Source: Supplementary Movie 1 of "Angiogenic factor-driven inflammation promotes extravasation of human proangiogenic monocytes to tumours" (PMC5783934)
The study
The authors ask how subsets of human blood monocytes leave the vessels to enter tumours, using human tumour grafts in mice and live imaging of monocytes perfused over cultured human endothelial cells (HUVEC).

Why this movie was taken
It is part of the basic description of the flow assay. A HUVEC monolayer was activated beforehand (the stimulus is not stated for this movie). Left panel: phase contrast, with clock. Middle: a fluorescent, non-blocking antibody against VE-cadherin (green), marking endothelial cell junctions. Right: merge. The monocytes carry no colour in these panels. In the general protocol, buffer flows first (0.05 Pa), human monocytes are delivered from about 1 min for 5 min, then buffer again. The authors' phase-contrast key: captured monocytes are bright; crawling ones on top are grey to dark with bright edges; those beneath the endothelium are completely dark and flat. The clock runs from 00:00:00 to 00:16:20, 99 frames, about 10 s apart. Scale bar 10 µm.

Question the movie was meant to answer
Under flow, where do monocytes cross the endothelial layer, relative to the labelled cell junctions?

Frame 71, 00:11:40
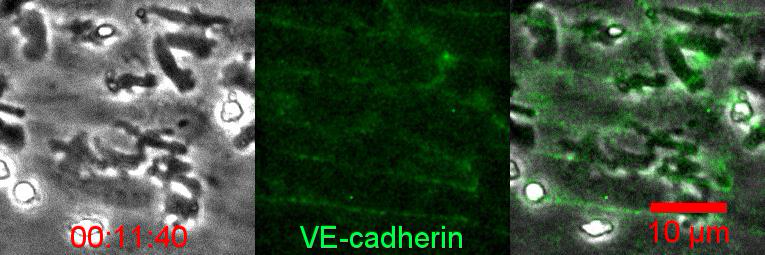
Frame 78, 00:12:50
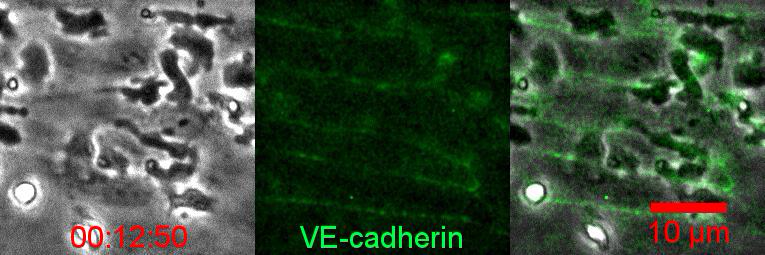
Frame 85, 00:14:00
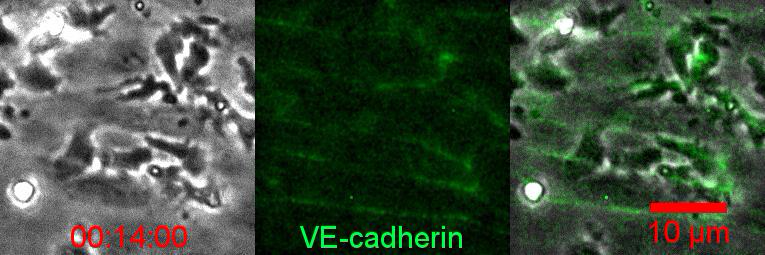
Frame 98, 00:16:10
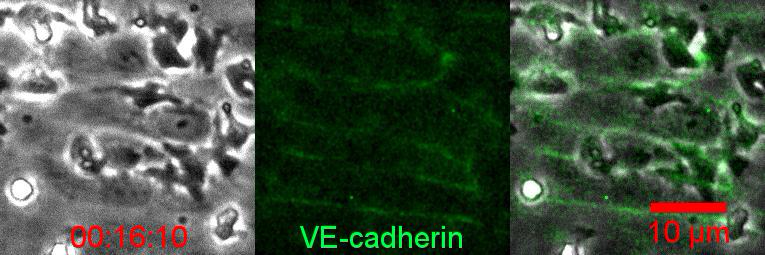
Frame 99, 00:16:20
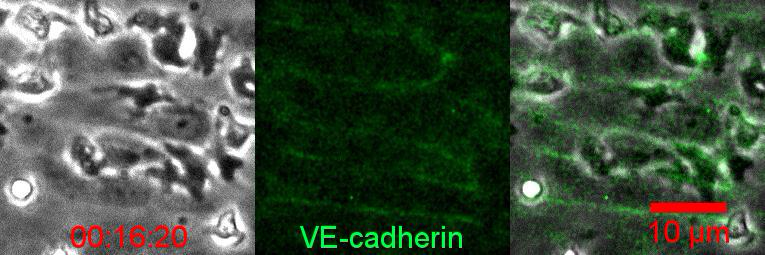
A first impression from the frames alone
The rod-shaped tail beads up and a dark remnant stays after the body withdraws. Seen: at 12:30-12:50 the dark rod has a swollen tip. At 13:30 and 14:00 separate dark dots lie where the rod had been. The inner dot stays near the former tip until 16:20, while the body retreats toward or beyond the field edge. The bright ring once on this tip had gone, and the remnant is wholly dark, as cells beneath the endothelium are in the authors' key. Inference: the thin tail pearled and broke, depositing a fragment, perhaps under the endothelium or in a closing pore. This is independent of the ringed body near the lower border and was not recorded in the notes.

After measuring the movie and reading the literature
Crossing monocyte seems to leave tail bead
In one event, a human monocyte that had probably just squeezed through an endothelial layer pinched its tail into beads and one small bead stayed near the crossing site, but whether it was fully cut off, and whether it lay under the layer, cannot be settled from this film.

This is one event in one cell. Whether the bead was finally cut off, what it is made of and how deep it lies cannot be tested here: the monocyte is unlabelled, there is no depth series, and the parent cell leaves the field.

What is seen is clear. At the left edge a bright monocyte shrinks while a flat dark area grows beside it, the authors' own signature of crossing. Its last bright, ringed part dims into the tip of a dark rod by frames 61-64, and the kymograph follows that tip without a gap to the end. The tip swells, a neck appears by frame 76, and two beads are plain at 80-83. The darkest path joining bead and body fades from grey level 37 at frame 73 to 98 at frame 83, and no link stands out at 84-90.

Several measurements weaken the simple story of a break. At 91-92 a dark bridge touches the bead again, which the first reader missed; it is gone at 93. The bead is about a third larger afterwards, and it moves about 7 pixels after frame 82 while the labelled junctions stay still. The bright halo between two dark bodies could hide a thin thread. From frame 94 the rod cell is effectively out of view.

The best reading is that the monocyte's thinned tail pinched into beads and left one near the junction where it crossed. A sub-endothelial position is little better than even: a similar dark dot was present before monocytes arrived, and small roaming beads, perhaps platelets, can look dark. A dropped platelet is the main alternative to a tail bead, though this bead grows out of the shrinking cell itself. The cause of the pearling is untested.

None of three other movies gave a clean repeat, on sampled frames; Movie 4 shows one thin tail and a fading thread. The text does not discuss tails or fragments. Supplementary Fig. 6b shows this field but ends at about movie frame 68, labelled 20 min where the movie clock reads 11:10. The movie's scale bar would make monocytes about 3 µm across. Times and sizes therefore need care.

Tail elongation with fragments left at vessel walls is already described for neutrophils. What remains is one likely human monocyte example at a labelled junction. Membrane-labelled monocytes over labelled endothelium, imaged in depth with the whole cell in view, would decide it.

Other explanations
1. Still tethered by a thread too thin to see: about 40% that it lasts to frame 92, about 15-20% to frame 99. For: fading neck, dark bridge at 91-92, halo that could mask it. Against: no resolved link at 84-90 or 93. If so, this is a stretched tail, not a shed fragment.
2. A platelet or other small body carried at the rear and dropped: about 15%. For: ringed beads of similar size roam this field and can look dark. Against: the bead arises from the shrinking luminal part of the crossing cell and necks off a rod of similar width.
3. Debris present beforehand: under 3%. Against: no comparable dot in frames 1-6, continuity with the tip.
4. Drift or repeated frames: under 2%. Against: shift 0.1 px or less, minimum mean frame difference 12.8.
5. The bridge at 91-92 belongs to the neighbouring dark cell, not the rod cell. Cannot be excluded; both are at the field edge. It would remove evidence for a tether.

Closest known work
- NEAREST: PMC13694715 (passages read). Same: elongated neutrophil tails held in the sub-endothelial space with deposited spherical fragments of about 2 µm radius; cites Hyun 2012 for uropod elongation. Differs: mouse neutrophils in vivo, fragments mainly reported as increased in Gpr84 knockouts. Left as new here: one likely human monocyte example, followed frame by frame at a labelled junction.
- PMC7806483 (passages read). Same: elongated neutrophil uropods detach as trails, filmed live; its introduction (Lim 2015, Hyun 2012) links this to exit from vessels. Differs: fibronectin-coated chamber, no endothelium.
- PMC10431918 (searched for fragment and remnant terms, no match): CD31 in uropod detachment of extravasating neutrophils.
- PMC4848558 (abstract opening only): Rho and human monocyte motility; tail retraction in macrophages.
- PMC11473597 (abstract only): migrasomes on retraction fibres; similar bead form, but on a thin fibre rather than a thick pearling rod.

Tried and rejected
A hole-filling search for the tip's ring (frames 52-71) found nothing even where the ring is plain, so it was discarded. Tracking of the debris dot jumped to the clock digits after frame 65; only early positions are used. The first link script failed on import, rewritten. 'Dot size is stable', written in my first draft, was withdrawn: area rises by about a third after frame 92. Darkness as proof of depth was rejected. Movies 2-4 were judged by eye, without automated counting.

